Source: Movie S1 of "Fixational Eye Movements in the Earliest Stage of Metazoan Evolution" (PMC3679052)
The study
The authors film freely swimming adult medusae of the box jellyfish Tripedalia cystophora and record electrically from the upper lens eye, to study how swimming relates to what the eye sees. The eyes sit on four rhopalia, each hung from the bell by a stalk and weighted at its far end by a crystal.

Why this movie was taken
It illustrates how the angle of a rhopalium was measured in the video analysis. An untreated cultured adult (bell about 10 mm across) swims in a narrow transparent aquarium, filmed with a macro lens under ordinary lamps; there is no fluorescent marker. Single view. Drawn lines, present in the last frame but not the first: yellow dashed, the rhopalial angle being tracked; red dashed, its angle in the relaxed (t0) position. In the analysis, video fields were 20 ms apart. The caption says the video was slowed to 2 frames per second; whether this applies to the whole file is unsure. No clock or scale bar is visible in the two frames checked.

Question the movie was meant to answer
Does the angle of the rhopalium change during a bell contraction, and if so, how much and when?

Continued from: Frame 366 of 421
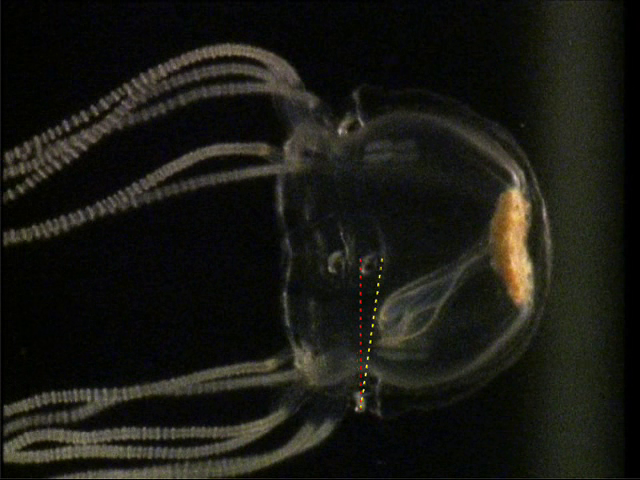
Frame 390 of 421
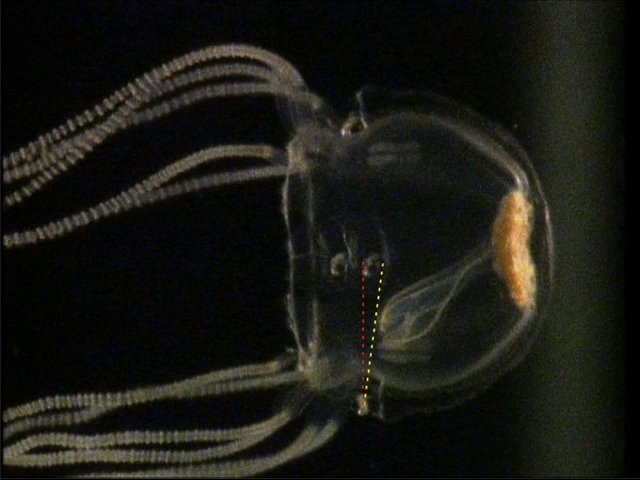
The medusa is coasting between strokes with its swim muscle apparently relaxed, and the tracked rhopalium is still on its way back to rest. The velarium, a single wavy edge before, now shows two nearly straight contours and lies slightly closer to the bell, as a slack ring would once water stops pressing it outward. The upper and lower rhopalia keep their separation within measurement error, so the bell is not squeezing. The apex still gains 3–4% of a bell length on a drifting particle, as in a glide.

The drawn lean stays at 7–8°, against 8° before, upper end toward the apex, and the repeat supports the recent 4° drop as real. The rhopalium's own outline is now only about 4° from its direction before the stroke. The rhopalium thus rights itself late, mostly after refilling, as expected if its stalk and weighted crystal move slowly through water. This is one new image, probably 20 ms.

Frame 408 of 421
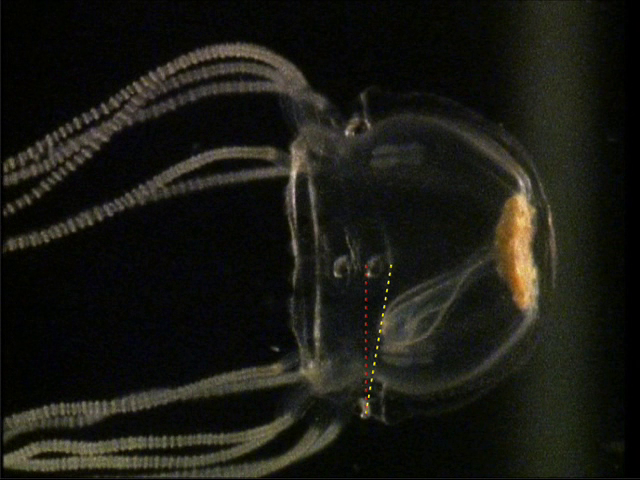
The medusa is still gliding between strokes with its swim muscle apparently relaxed, and the tracked rhopalium is close to rest, though how close is unclear. The drawn lean reads about 9° and then 9.5°, against 7–8° before, upper end toward the apex, a rise within the scatter. The rhopalium's own bright outline instead continues to turn back, to within 1–2° of its direction before the stroke, about the limit of what can be read. The return may therefore be nearly complete, with the drawn line overstating what remains, or stalled about halfway. A full return would fit the crystal's weight and stalk elasticity; a stall would fit slow settling or persisting wall bending.

Since before the stroke the bell has also pitched about 5° apex-down, so a rhopalium carried partly with the bell would keep some lean without being bent on its stalk.

The velarium's two contours become smoother and more distinct and enclose a wider gap, as a slack ring would without jet pressure. The upper and lower rhopalia separate by only about 1%, and the manubrium stays low. The bell slips about 3–4% of its length past a drifting particle per image. There are two new images, perhaps 40 ms.

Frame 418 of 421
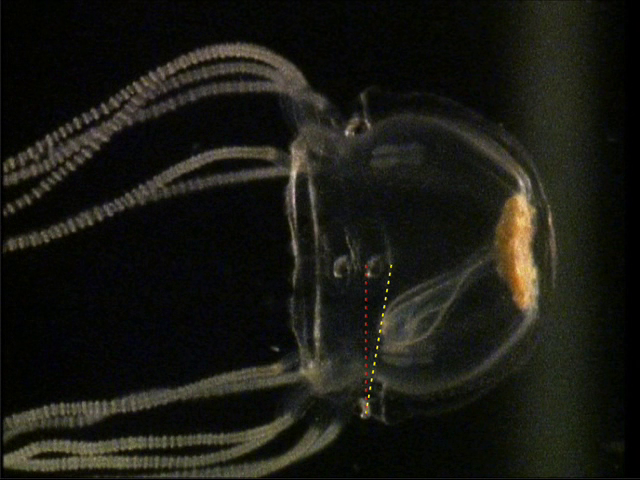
The medusa shows no new change, because this stretch repeats the image already described: bell width, velarial ring, manubrium and the roughly 9.5° drawn lean are all identical. The repeat is a held picture, not evidence that the rhopalium stays still.

Nearly at its end, the movie leaves the medusa gliding with its bell reopened and pitched about 5° apex-down from its starting posture. Across the marked stroke the drawn lean rose from 0° to 17–18°, was largest during refilling rather than at peak narrowing, and fell to 9.5°; the rhopalium's own outline peaked at the same phase, at about 12°, and came back to within a few degrees. The upper lens eye was therefore probably turned with it through squeezing and refilling and into the glide. Delayed righting by stalk elasticity and the crystal's weight remains a plausible explanation, but one stroke cannot separate it from local wall bending or water drag, nor settle whether the eye is fully upright before the next stroke.

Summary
*Tripedalia* swims by jets. Circular swim muscle probably squeezes the bell, the velarium shapes the outflow, and elastic mesoglea reopens the cavity. Weighted rhopalia hang on flexible stalks, so each stroke can disturb the eyes they carry. Times count from the relaxed image and assume each new image is one 20 ms field.

The movie shows one stroke twice: unmarked in frames 1–88, then the same 24 images again, about four times slower and with the angle drawn, from frame 89. The velarium bulges by frame 130 (about 60 ms). The upper and lower rhopalia draw about 30% closer by frames 200–221 (160–180 ms), and the body pitches 4–5° apex-down. The tracked rhopalium tips its upper end toward the apex, most strongly as the bell refills (frames 256–297, about 240–300 ms). Bell width is restored by frames 297–311 (300–320 ms), overshoots by about 3% and settles. The medusa then glides, and the rhopalium turns back.

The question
Yes: the rhopalium's angle changes during the stroke cycle. The drawn lean starts at 0°, with readings of 2–4° before any clear squeeze that are probably tracing scatter. It reaches 13° during squeezing (frames 172–193) and 15° close to maximum narrowing (frame 200). It peaks at 17–18° during refilling, about 60 ms or more after narrowing ends, and reads 9.5° at the end. The rhopalium's own small outline, read in the unmarked pass, agrees on direction and on the late peak but gives smaller angles: about 8° while squeezing, 12° during refilling and 1–2° at the end. Body pitch has the same sense as the lean; it cannot explain the peak or the later return, but could contribute up to 4–5° if the rhopalium is carried with the bell.

The movie answers partly. Change and order are clear; peak size lies somewhere between 12° and 18°, and completeness of return is uncertain. There is one rhopalium and one stroke, timing depends on the field interval, and the eye's own view is not resolved.

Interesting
1. The same bell width accompanies almost no lean before the stroke and a clear one after it (16° drawn, about 8° by outline), with no clear swing past vertical. The rhopalium may behave as a damped pendulum, blurring or shifting vision into the glide. The late lean is fairly certain; the mechanism is not. Tracking stalk and wall separately over many strokes, or displacing the rhopalium in a bell with blocked swim muscle, would test it.

2. The manubrium straightens during ejection and shortens and sags during refilling, probably carried passively by flow. I am moderately sure; its own muscle could contribute. Particle tracking inside the bell, with manubrium muscle inactivated, could separate these.

3. After refilling, the bell settles back from its overshoot, the velarium bulges again and the apex speeds up from 1–2% to about 5% of a bell length per image, without a squeeze (frames 311–366). Much of this is probably elastic rebound and the bell lengthening again. Other medusae gain forward push passively between strokes, but this has not been measured in *Tripedalia* (PMC13286346); a weak contraction is also possible. My confidence is low. Flow imaging together with rhopalial pacemaker recordings would separate these.

